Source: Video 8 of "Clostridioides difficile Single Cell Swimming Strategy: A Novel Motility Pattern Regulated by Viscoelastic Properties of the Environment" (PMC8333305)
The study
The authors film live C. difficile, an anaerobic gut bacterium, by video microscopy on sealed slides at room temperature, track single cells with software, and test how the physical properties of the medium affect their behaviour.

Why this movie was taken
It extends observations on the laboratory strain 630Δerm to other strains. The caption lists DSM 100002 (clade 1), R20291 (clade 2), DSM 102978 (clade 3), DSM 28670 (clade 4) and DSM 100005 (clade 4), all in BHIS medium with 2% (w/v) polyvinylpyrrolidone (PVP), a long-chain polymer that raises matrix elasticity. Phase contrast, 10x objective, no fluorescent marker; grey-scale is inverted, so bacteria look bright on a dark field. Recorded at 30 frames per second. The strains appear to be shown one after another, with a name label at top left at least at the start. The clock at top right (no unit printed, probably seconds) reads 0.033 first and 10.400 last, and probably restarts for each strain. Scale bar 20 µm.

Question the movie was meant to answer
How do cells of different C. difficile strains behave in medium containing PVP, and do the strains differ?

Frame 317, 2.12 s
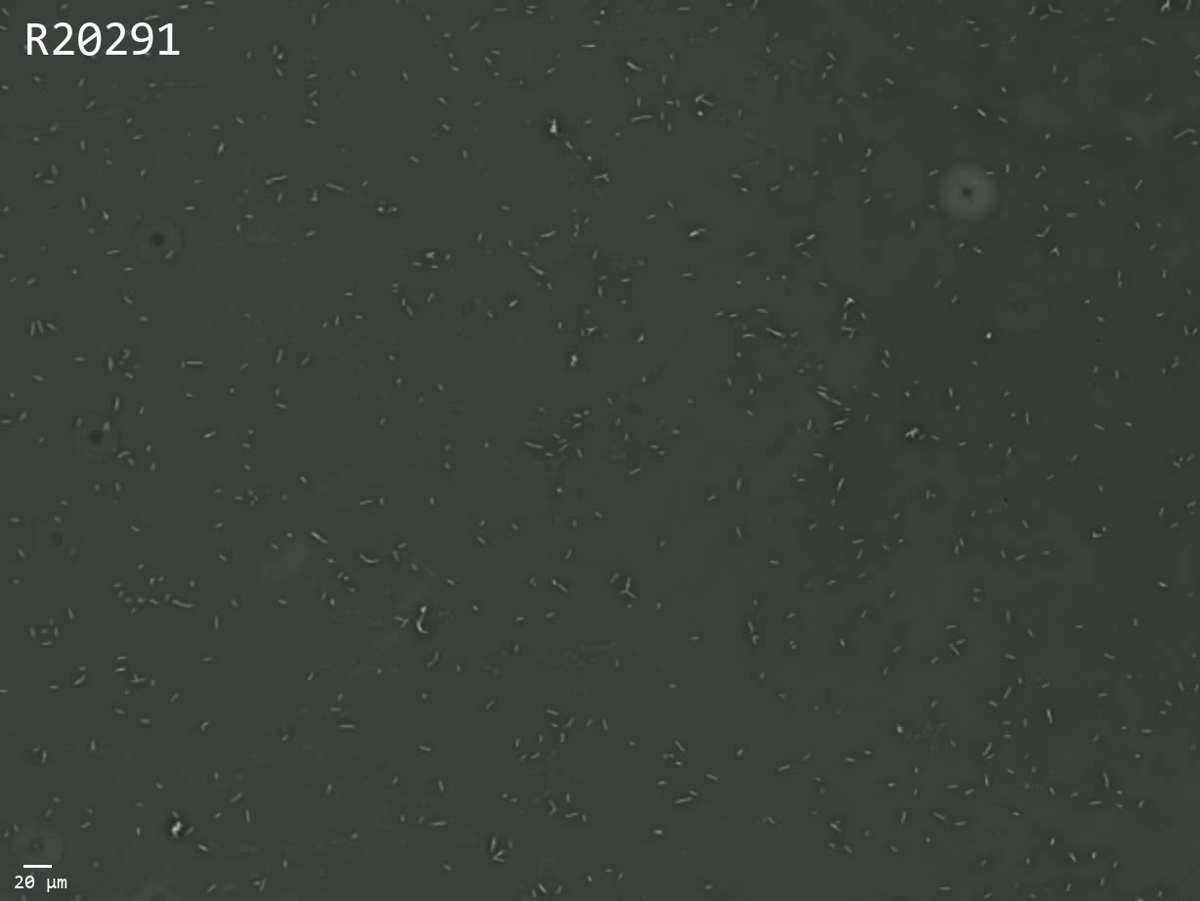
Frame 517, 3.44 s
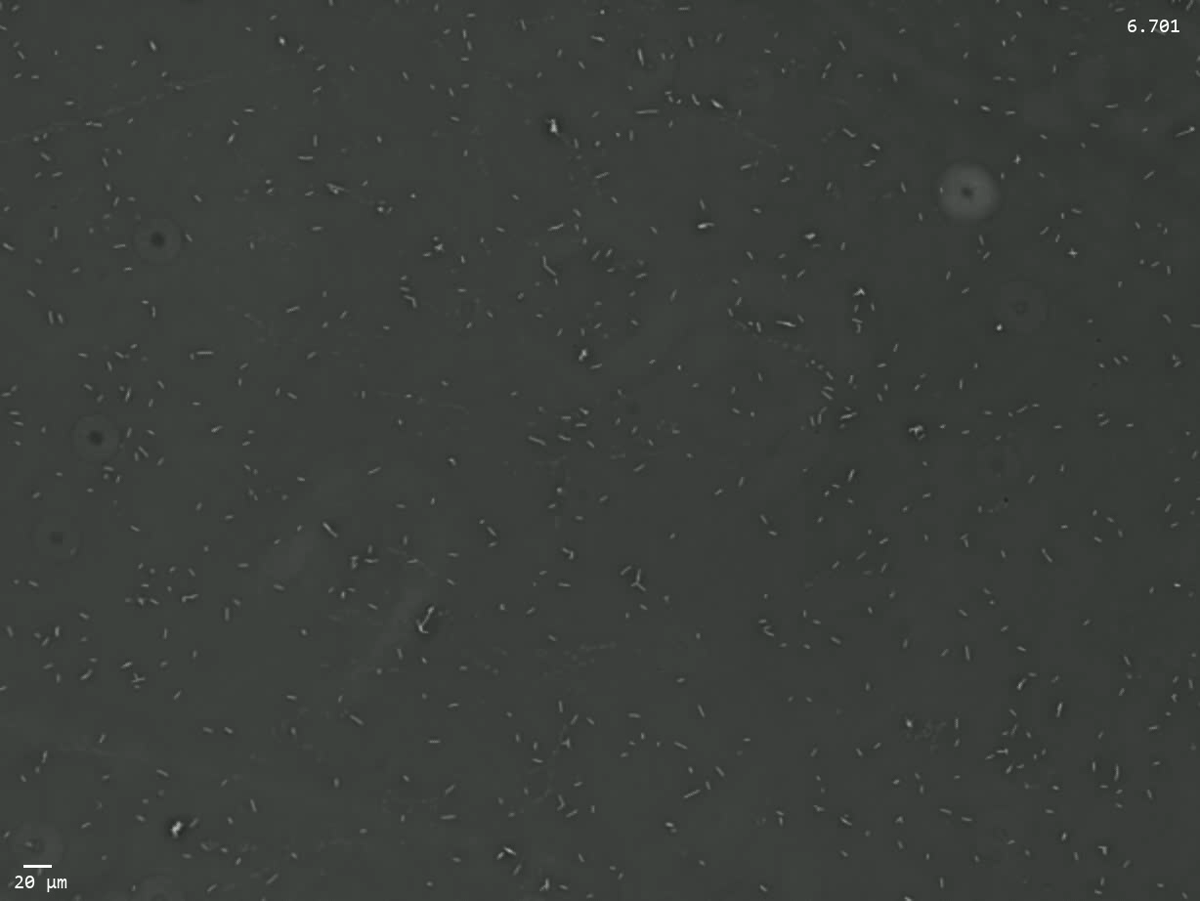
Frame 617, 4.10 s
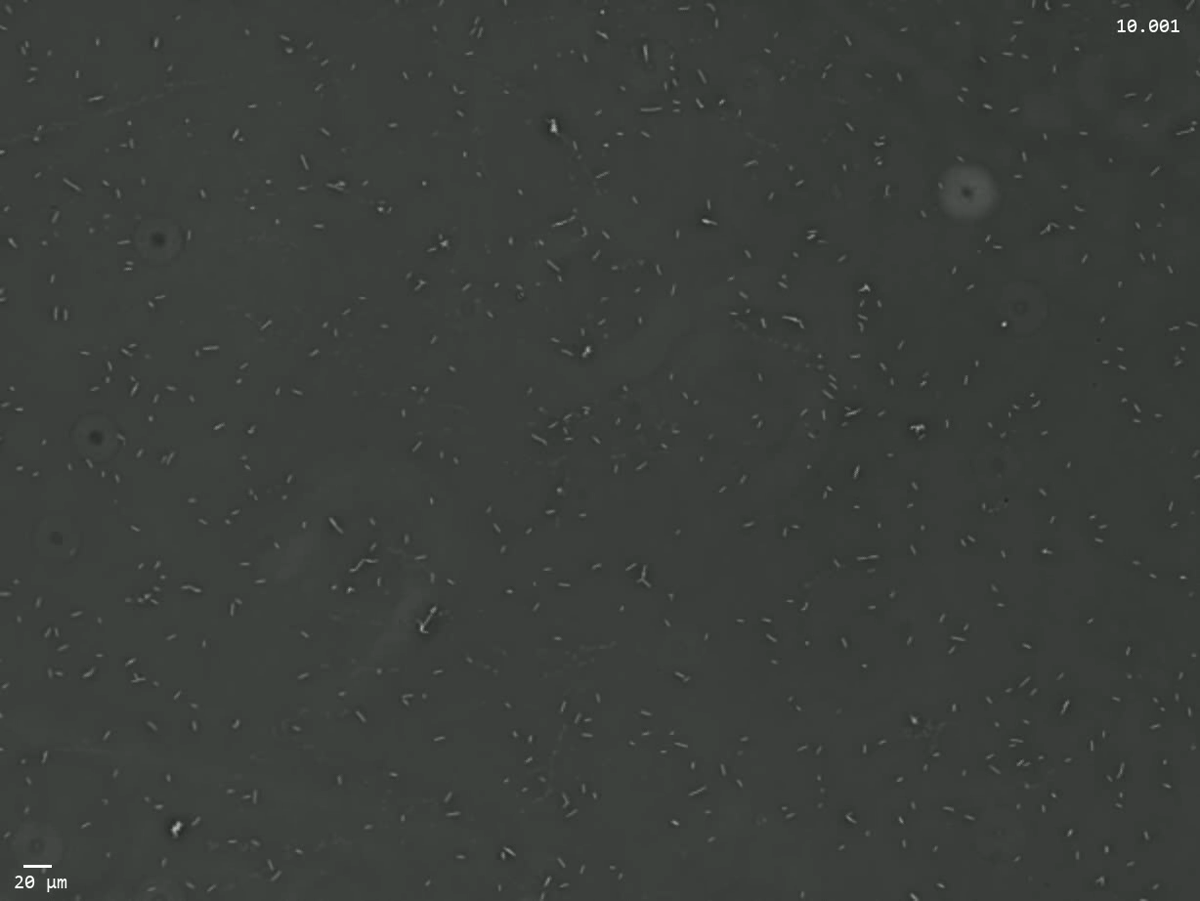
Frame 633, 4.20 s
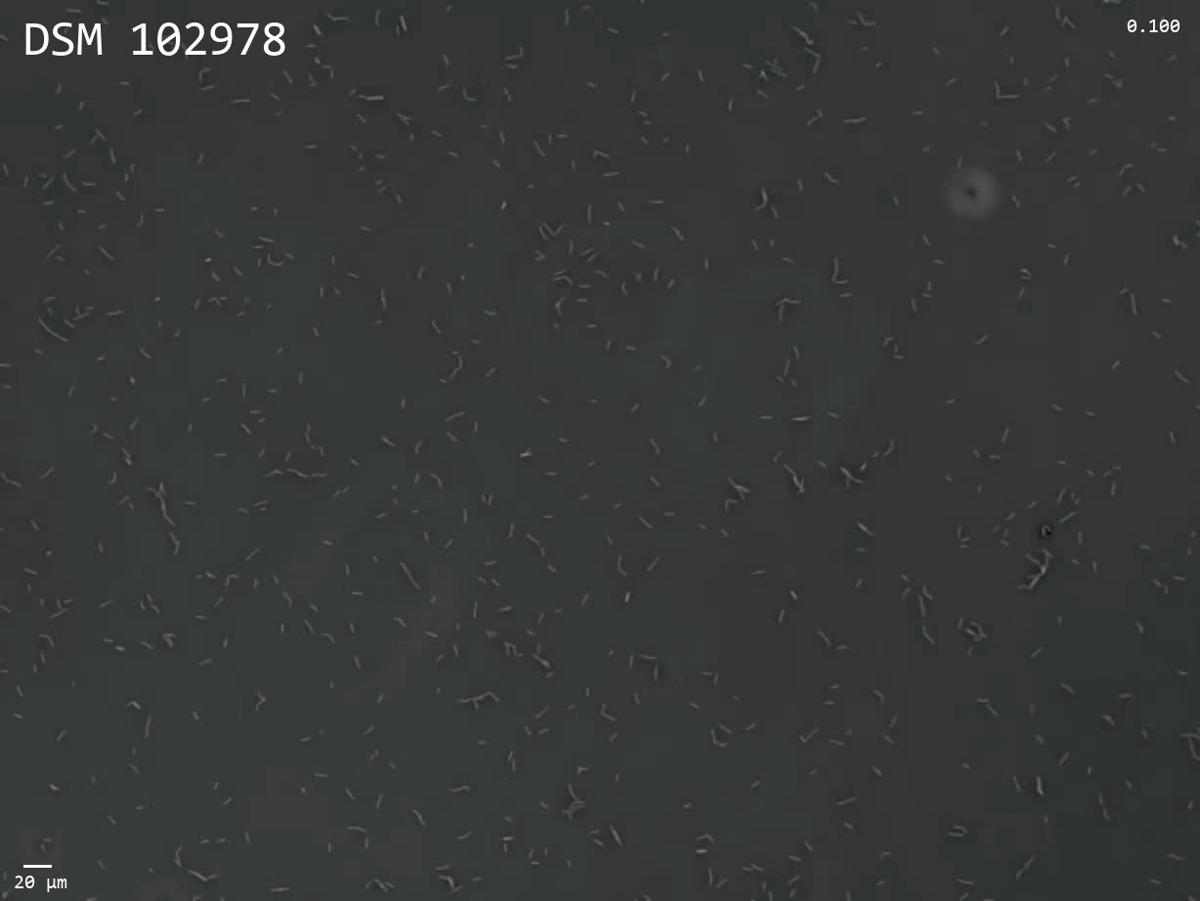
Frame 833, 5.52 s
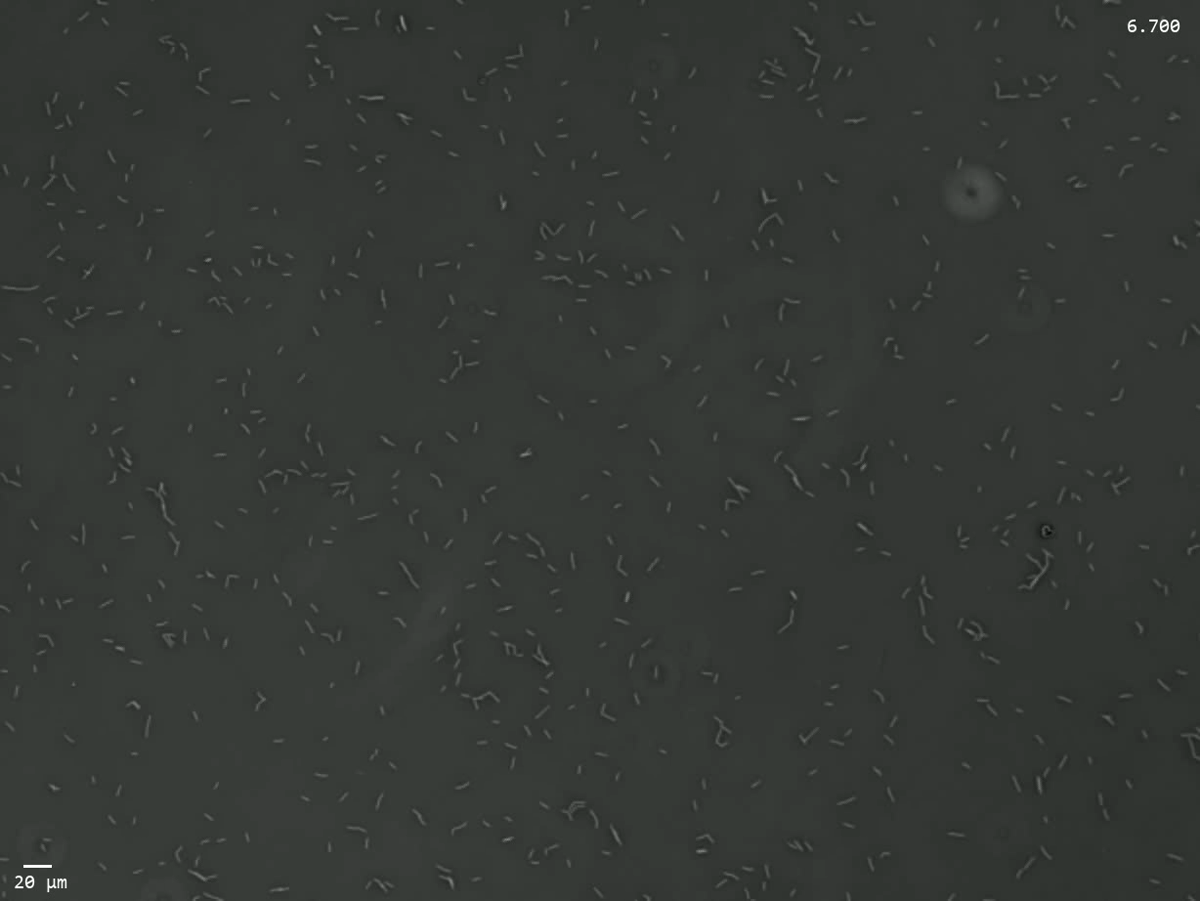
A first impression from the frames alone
The slowest strain explores furthest: reversal frequency, not speed, limits spread. DSM 100005 runs straight at about 6 µm/s, and its non-reversing rods end about 50 µm away in 10 s. DSM 102978 swims at about 11 µm/s, but over nine in ten swimmers turn back after about 1.5 s and usually end nearer home. In mucus, the first behaviour would favour crossing and the second local residence. The tracks support the contrast. The ecological meaning and a motor-switching cause are inference.

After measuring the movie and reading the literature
Slow straight swimmers outdistance faster back-and-forth ones
In one recording per strain of a gut bacterium in a polymer-thickened fluid, the typical cell of a slow strain that rarely turns back ends farther from its start after 8 seconds than that of a strain nearly twice as fast that keeps reversing, but whether this is a lasting strain trait is untested.

Swimming fast does not take a bacterium far if it keeps turning round. The first reader saw this in clips of Clostridioides difficile strains in 2% polymer. One test cannot be run: there is only one clip per strain, so nothing here shows a lasting strain trait.

The contrast between the clips is real. DSM 100005 swims at 5.2 µm/s, and 116 of 135 cells followed for at least 8 s never turn back. DSM 102978 swims at 9.6 µm/s, and 91 of 97 turn back. All four quadrants agree. The same code finds frequent reversal in 630Δerm at 0.8% polymer and little at 3.2%.

The typical slow cell does go farther. At 8 s, 66 of 126 DSM 100005 cells were more than 30 µm from their start, against 21 of 88 DSM 102978 cells; filling in lost tracks gives 54% against 28%. Two measurements weaken this. If all lost cells are placed as unfavourably as possible, the 8-s medians can overlap, though the 5-s medians cannot. Mean-square displacement favours the fast strain until about 7 s, and at 9 s it is 1635 against 1322 µm² with overlapping intervals. So 'explores furthest' holds for the typical cell, not clearly for the mean square.

Reversal is the main brake: unfolding the reversals of DSM 102978 raises its 9-s mean-square displacement from 769 to 3151 µm² and changes DSM 100005 little. But within each strain faster cells end farther away, so 'not speed' is too strong.

The cause is untested. In 630Δerm, going from 1.6 to 3.2% polymer covers the whole difference in reversal, and the paper's replicates at 1.6% vary from 13 to 58% of cells with continuous 10-s runs. A mismatch in polymer or culture could matter. Against that, 630Δerm becomes faster as it straightens, and no straight 630Δerm clip I measured was as slow as DSM 100005. A heritable difference is about as likely. Video 1, without polymer, had too few usable cells.

The principle is in the source paper: in one series, cells at 1.6% and 6.4% polymer swim equally fast but reach 16.7 and 87.8 µm. Its figures show only 630Δerm; strain numbers are absent. In Vibrio cholerae, turning frequency differs between strains and smooth-swimming mutants are expected to spread more. The mucus-crossing idea is untested here.

Replicated polymer dose curves for both strains, from one stock, would settle it.

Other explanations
1. Tracking artefact. Against: the same code finds 1.02-1.04 reversals/s in 630Δerm at 0.8% (Videos 5, 7) and 0.018-0.081 at 3.2%; contrast in 4 of 4 quadrants; medians survive filling in lost cells. For: worst-case bounds overlap at 8 s, and raw MSD is inflated. As whole explanation 3%. 
2. Uneven polymer, culture state or slide. For: one clip per strain; the paper gives 13-58% of 630Δerm cells with continuous 10-s runs at 1.6% across replicates; medians at 3.2% range from 1.15 to 16.57 body lengths; its 6.4% cells are described as slow and very straight. Against: clips are labelled 2%; a mismatch between 1.6 and 3.2% should make straight cells faster, not slower. About 45%. 
3. Heritable strain difference. For: large and uniform across the field. Against: n = 1 clip per strain, no genetics, no baseline without polymer. About 45%. 
4. Surface curvature as main brake. Partly present, but unfolding reversals alone lifts 102978 above 100005. 5%.

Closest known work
PMC8333305 (source, opened, whole text): nearest. Same: fewer turnarounds, higher displacement, independent of speed in one series. Differs: one strain across polymer dose; strains at fixed polymer not quantified. What is left as new: the per-strain numbers, from single clips. 
PMC8478464 (Vibrio cholerae, opened in passages): run durations set effective diffusion; turning frequency 0.49 Hz in O395-NT against 0.14 Hz reported for an El Tor strain; smooth-swimming mutants expected to have enhanced diffusion and outcompete wild type in infection. Same argument, different species with one polar flagellum. 
PMC10098170 (C. difficile nutrients and speed, opened in passages): 630Δerm only, no strain comparison. 
PMC12285255 (C. difficile ribotypes, opened in passages): the one passage returned covers surface motility on agar. 
PMC4128160: could not be opened.

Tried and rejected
Raw 9-s MSD as proof of a twofold advantage: rejected, track loss is selective. 
First tracking without stitching: kept fewer fast cells; replaced. 
Intrinsic reversal without polymer (Video 1): too few cells above threshold; not evidence of absence. 
Passive-cell jiggling as viscometer: not interpretable, stuck cells and slow swimmers mix. 
Polymer series as a clean test of reversal against speed: fails, both change together between 1.6 and 3.2%. 
Failed or cut-off runs: checks printed nothing; Video 5 at 6.4% and Video 6 at 6.4% not measured; Video 7 at 0.4 and 6.4% had 3 swimmers each.

